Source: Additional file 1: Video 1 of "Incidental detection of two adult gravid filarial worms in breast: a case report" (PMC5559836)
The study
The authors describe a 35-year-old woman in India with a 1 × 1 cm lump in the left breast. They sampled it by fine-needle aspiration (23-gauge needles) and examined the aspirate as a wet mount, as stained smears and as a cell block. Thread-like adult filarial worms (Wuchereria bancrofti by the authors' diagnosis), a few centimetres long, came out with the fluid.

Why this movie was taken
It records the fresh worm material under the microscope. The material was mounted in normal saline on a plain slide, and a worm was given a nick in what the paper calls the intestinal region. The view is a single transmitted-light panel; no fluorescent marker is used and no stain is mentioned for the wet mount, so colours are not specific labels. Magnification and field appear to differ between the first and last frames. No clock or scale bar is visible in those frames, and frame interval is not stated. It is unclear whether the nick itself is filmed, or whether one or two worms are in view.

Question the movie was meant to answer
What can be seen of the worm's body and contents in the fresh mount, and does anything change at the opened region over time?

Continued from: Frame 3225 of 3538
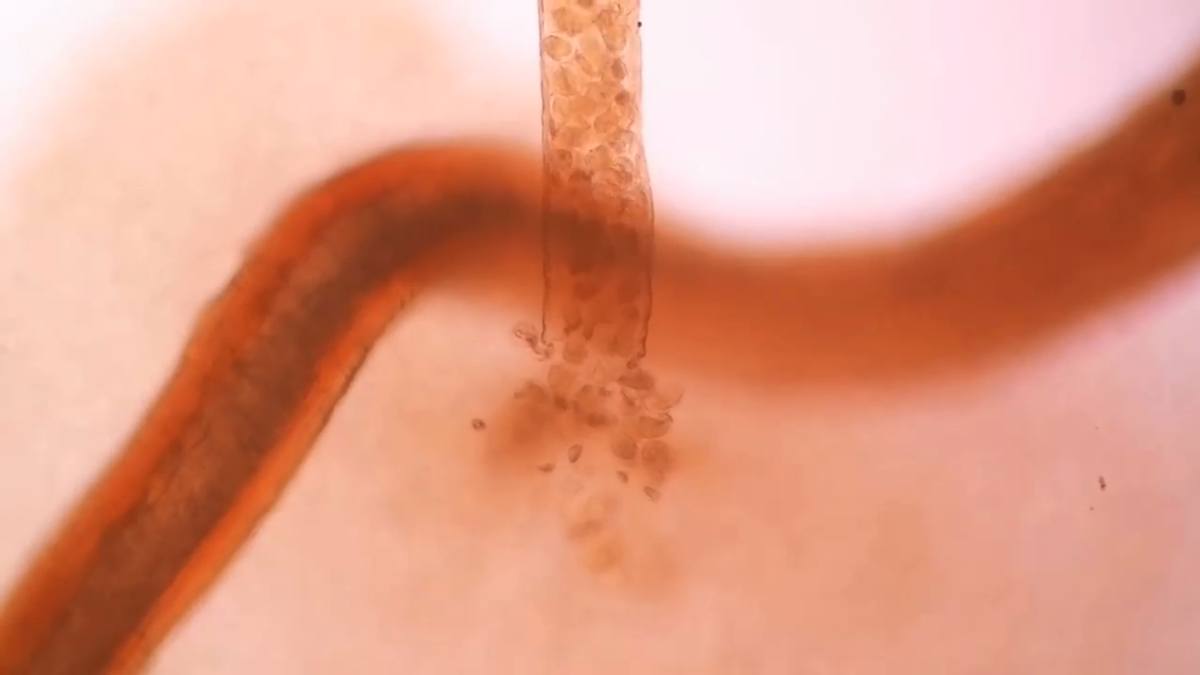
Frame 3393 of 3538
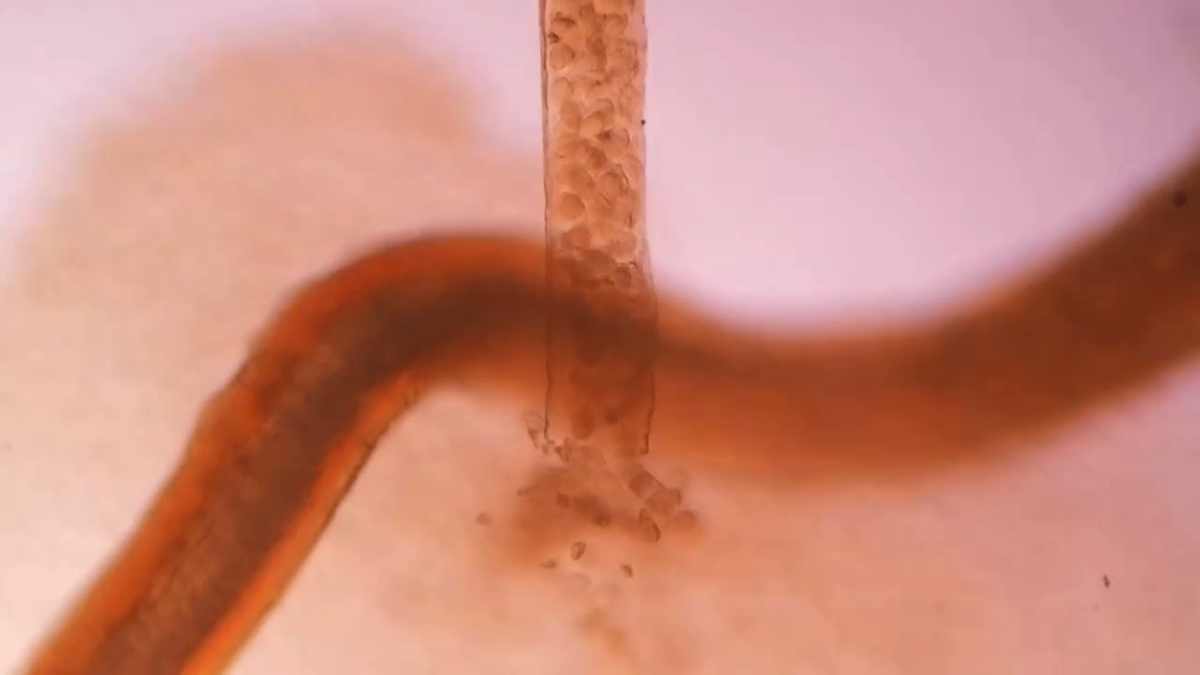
The torn tube still discharges, at close to its slowest pace so far. Ovals inside the sheath slide a little over two body lengths toward the mouth, about one per 75 frames, even though a refocus partway through blurs some of them. The outlying arm moves partly back beside the mouth by about one body length. Since the column inside never visibly reverses, this sideways shift is a local rearrangement by emerging bodies or a weak eddy, not material returning to the tube.

Few ovals are distinct between mouth and arm and no growing heap forms, as expected if a slow trickle of bodies sinks or spreads out of focus as fast as it arrives. Nearby spindles and the speck in open saline keep their spacing to the sheath.

The sheath keeps its width, its torn corner stays folded and crowded ovals still fill it, so the organ has neither collapsed nor emptied, and it is being refilled from farther back. The worm's bends and pleats hold, with no contraction and no recognisable coiled larva.

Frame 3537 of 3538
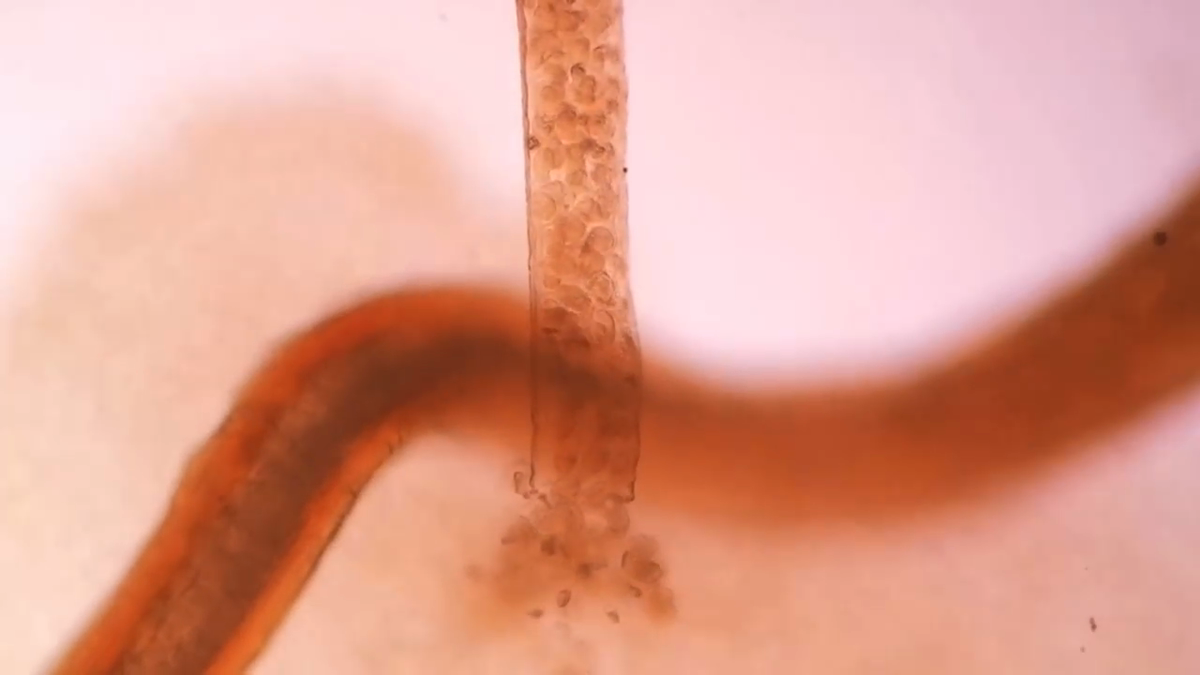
The torn tube is still slowly discharging as the movie ends. Ovals inside the sheath slide about two more body lengths toward the mouth, at much the same pace as just before. Late in the interval pale, rounded ovals fill the gap at the mouth, as expected of fresh arrivals, and the outlying arm is pushed about one body length farther out, level with the spindle-shaped bodies below. Those spindles and the speck in open saline keep their spacing to the sheath, so the push is local.

The sheath keeps its width and stays packed, and neither it nor the worm contracts in view. The steady one-way movement fits residual pressure or elastic recoil farther back, though contraction of the organ's own sheath out of view cannot be excluded.

Across the movie, two tube ends lie almost idle among shed bodies, while later views show contents sliding through a thin-walled organ, most likely a uterus, that sheds passive ova or early embryos. The worm shows no active movement. No microfilaria was recognised, and stillness alone does not prove death.

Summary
A filarial worm packs long, thin-walled reproductive tubes and a gut inside a pressurised, muscular body wall, so opening it should let pressure and elastic recoil push organs and contents out. At frame 1 a granular tube is already outside the worm, its tip in a cloud of shed bodies. That cloud stays essentially unchanged to frame 949, with at most a creep of about one body length in the tube's last stretch. Closer views (frames 953–1425) show a torn sheath packed with units like the separate, passive ovals outside, also idle. From frames 1537 to 2121 a tube in a far larger round cloud is discharging: its filling slides about ten body lengths toward the mouth and the heap spreads outward from the tip. From frame 2125 bodies stream down a tube lying across a worm loop, about one body length per 15 frames. After a break at frame 2480, most of the heap is gone and the stream continues at about a third of that pace, slowing further but still running at frame 3537. No worm muscle contraction was seen. Frame intervals are unknown, and cuts hide the nick and the main bursts.

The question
The movie largely answers this. The wet mount shows a translucent body wall with internal tubes (frame 1) and a thin-walled tube packed with rounded bodies (frames 953, 2481, 3537). The contents are most likely ova or early embryos in a uterus, although that identity and the species are not proven here. No microfilaria was recognised.

Something does change at the opened end: packed bodies travel along the organ and out of its mouth (frames 1537–2121, 2125–2479 and 2509–3537), while the sheath wall and, in the wide view, lone bodies in the saline stay put. In the first two views the same kind of comparison finds almost no movement. Differences across cuts cannot be read as events. Whether the worm was alive, and how many worms and tubes are present, stays unresolved.

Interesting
1. Ovals without recognisable larvae, even inside the tube (frames 953, 3537). In *Brugia*, the distal uterus holds mostly prelarval stages (PMC4095040) and eggs grow from about 16 to 38 µm as embryos develop (PMC2910707). This could therefore be a distal uterine segment, an unmated female, or blocked development. Absence is moderately sure, its cause unknown. Nuclear staining along the whole tract, with a search for sperm, would separate these.

2. The contents keep flowing one way through a sheath that holds its width and shows no contraction (frames 2605–3537). The flow is clear; its drive is a guess. Stored pressure or elastic recoil should decay smoothly. Contractile sheath cells, known on the *Brugia* gonad (PMC2910707), should give pulses. Timed filming of the whole tube, with and without a muscle relaxant, would tell.

3. Discharge as a round cloud in one view and a heap with a cord in another (frames 1801, 2481). In the wide view, slow outward pushing from the mouth is seen enlarging the disc, while the cord, already in place, barely moves. Sticky or tightly packed contents might slide out as a plug. Continuous filming of measured cuts, with tracer beads in the saline, would test it.

